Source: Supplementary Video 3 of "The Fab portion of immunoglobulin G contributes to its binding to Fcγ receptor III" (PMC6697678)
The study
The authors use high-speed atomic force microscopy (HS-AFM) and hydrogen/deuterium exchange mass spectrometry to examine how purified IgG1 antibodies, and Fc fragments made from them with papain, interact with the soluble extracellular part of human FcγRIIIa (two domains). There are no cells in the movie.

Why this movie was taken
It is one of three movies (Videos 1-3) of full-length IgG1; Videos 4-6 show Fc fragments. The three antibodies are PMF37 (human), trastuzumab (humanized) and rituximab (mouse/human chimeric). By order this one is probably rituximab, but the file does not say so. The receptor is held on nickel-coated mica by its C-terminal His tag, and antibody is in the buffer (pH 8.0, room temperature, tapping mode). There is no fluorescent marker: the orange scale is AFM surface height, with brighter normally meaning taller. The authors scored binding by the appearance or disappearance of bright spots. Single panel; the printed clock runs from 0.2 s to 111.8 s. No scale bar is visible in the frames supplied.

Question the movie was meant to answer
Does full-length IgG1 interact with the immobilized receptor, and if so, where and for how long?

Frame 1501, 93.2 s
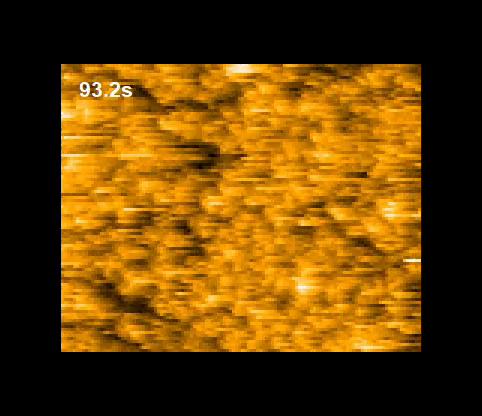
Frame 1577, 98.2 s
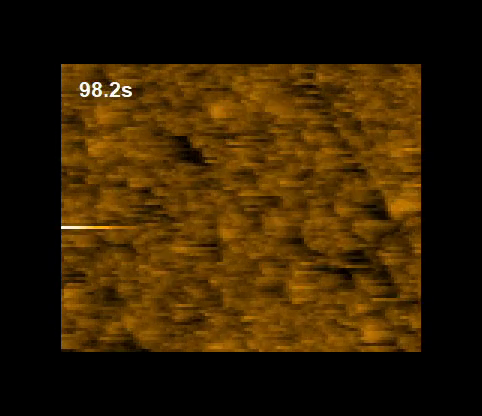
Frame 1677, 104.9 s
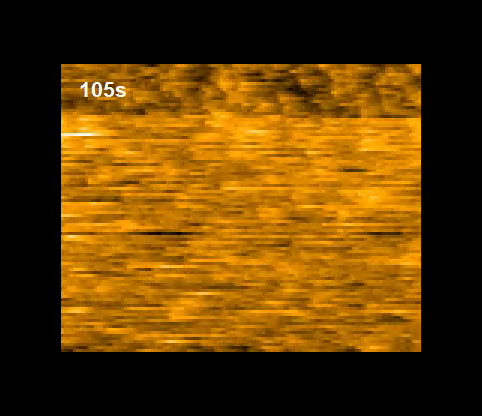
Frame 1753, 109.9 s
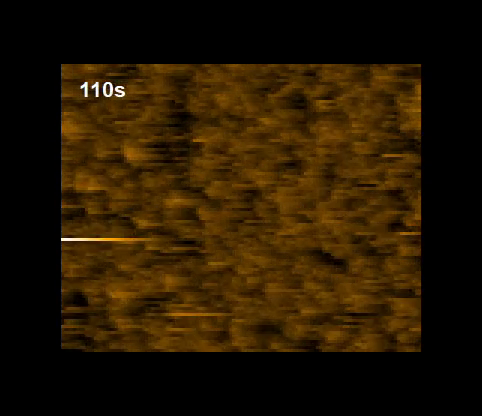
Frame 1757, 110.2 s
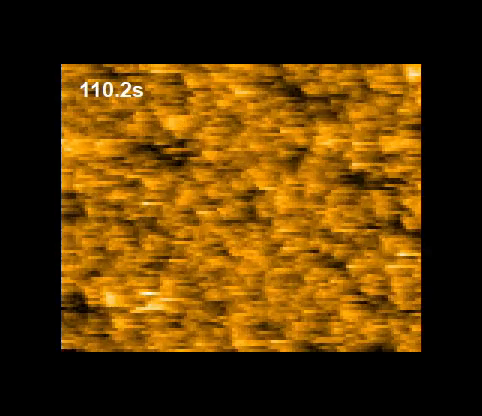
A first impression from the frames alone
A neighbouring place is occupied while the reused right site is empty. Seen: the right site is scored low from about 101.8 to 102.4 s between two bouts, yet the 102.2 s scan shows one of the tallest compact spots of the film, nearby but clearly lower. By 105.4 s raised protein is back at the original site. The notes call this interval a plain gap. A similar exchange occurs near 94.6 to 95.2 s, when the site is low and protein stands separately at the border. Inference: one IgG1 may swap between adjacent receptors, or swing between an Fc-held and a Fab-contacting pose, instead of leaving the surface. Dwell times per site would then underestimate total residence. Two independent antibodies, tip pushing or a moving receptor cluster remain possible.

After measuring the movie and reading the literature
Bright spots hop sideways on receptor carpet
In this film, 33 of 253 vanishing bright spots were followed in the very next scan by a new spot about one spot-width away, where about 6 were expected by chance, so some tall objects, possibly antibodies, seem to shift sideways rather than leave, although the cause is untested and the single reported event is not itself proof.

The question is whether an antibody that disappears from one place on a receptor-coated surface has left, or has moved next door.

What cannot be tested comes first. Nothing labels the moving object as IgG, tip force was not varied, and no antibody-free stretch is identified. The reader's own test failed: the two named places are no more anticorrelated than random pairs (r = -0.04). The 102 s event was also not scored as a hop by my film-wide test.

The observation itself holds. After drift correction, the right-hand site is low at 102.0-102.4 s, a tall spot lies 12-15 native pixels lower at 102.0 and 102.2 s, and the original site is high at 102.6 s. The neighbouring carpet is still, so these are different places. However, the site had been mostly low since 94.4 s, the material steps down over several scans, and the earlier 95 s exchange uses another place. Two independent molecules explain this one event about as well.

The film as a whole says more. Of 253 spots that vanished, 33 were followed in the next scan by a new spot 7-13 pixels away; other lags gave 5.9 on average and never more than 12. The excess appears only at the next scan, in all four time segments, and before this event. Injected spots that did not hop gave no clear excess, and injected hops were detected. Dark pits gave only a small excess, 69 against 57; part of the effect may therefore be carpet movement. The distance window was picked after binned counts were seen.

Across the other films the excess is clear in Video 1 (IgG, 12 vs 1.8) and Video 6 (Fc, 11 vs 1.7), setting-dependent in Video 2 (IgG), and absent in Videos 4 and 5 (Fc). Coarser decoding does not explain the absences. Hopping in an Fc film means Fab arms are not required, and origins are not preferentially revisited, so the Fc-to-Fab swing is unsupported. Hops have no downward bias, which disfavours simple dragging; tip-assisted release and recapture remains open.

The paper scores appearance and disappearance and plots only dwell times (Fig. 2; Supplementary Fig. 2). Fig. 1a appears to show IgG passing to a neighbouring object. IgG moving among nearby epitopes is known. New here is a count on Fc-receptor carpet. If the objects are IgG, residence would be underestimated by about a tenth in this film, too little to explain the threefold IgG-Fc dwell difference (inference).

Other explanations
1. Two independent antibodies, for the 102 s event alone: about 0.45. Spots with z>=5 occur 0.47 per scan, about 0.02 per scan in this neighbourhood; A was empty in many scans, so one coincidence is unremarkable. It cannot explain the film-wide excess.
2. Tip-caused displacement as main cause of the excess: about 0.2. For: HS-AFM tips disrupt even streptavidin-biotin (PMC7496922); the 102 s track runs downward. Against: no downward bias film-wide (12 down, 22 up; mean |dy| 6.1, |dx| 6.2). Tip-assisted detachment with recapture stays open.
3. Moving receptors, loosely adsorbed protein, or a large object whose brightest part changes: about 0.25. For: no label; steps near one spot width; small dark-pit excess, strongest in Video 6. Against: dark excess is 1-2% of vanishings versus 11% (main) and 7% (Video 6) for bright spots; the nearby carpet is still at 102 s.
4. Swing between Fc-held and Fab-contact poses: about 0.05. Against: Video 6 (Fc) also shows hops; steps add up to 15 px; no return to origin.
5. Drift/same place: below 0.03.
6. Filter or pairing artefact: below 0.05.

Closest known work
Nearest opened: PMC7305102 (passages): HS-AFM of IgG on DNA-origami epitopes 3-16 nm apart, with wandering, monovalent and bivalent states; it cites Preiner 2014, 'IgGs are made for walking on bacterial and viral surfaces'. Same: single IgG moving among nearby attachment points. Differs: Fab-antigen bivalency. Left as new: a counted excess of next-scan, one-spot-width relocations on an Fc-receptor carpet. Preiner was searched for, not found and not read.
PMC6697678 (source; opened): same films; dwell times and Fig. 1a; no hop statistic.
PMC7496922 (opened passages): tip-induced dissociation; streptavidin-biotin.
PMC8876274 (opened passages): same group's method on C1/C1q and IgG; residence times; no neighbour exchange in passages read.
PMC9905677, PMC4161299, PMC4671060 (abstracts only): rituximab-FcγRIII with serum proteins; membrane-protein hopping/rebinding.

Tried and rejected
Drift and background-filter artefact as explanations: rejected. Chained or double-counted pairs: some existed (two pairs shared one appearance at 101.9 s); one-to-one pairing kept the excess. Coarser decoding of other films as the reason for their lower counts: thinning the main film to 3 of 4 scans still gives 25-37 vs 4.5-5.8, so this does not explain Videos 4 and 5. A/B anticorrelation: no support. Return to origin: no support. General downward dragging: no support. Neighbour rate when a site is empty versus occupied: higher in five of six films by paired difference (main 0.065 +/- 0.013), but possibly biased by annulus, filter and scaling, and present in Fc films; not relied on. First drift script failed on blank end frames.

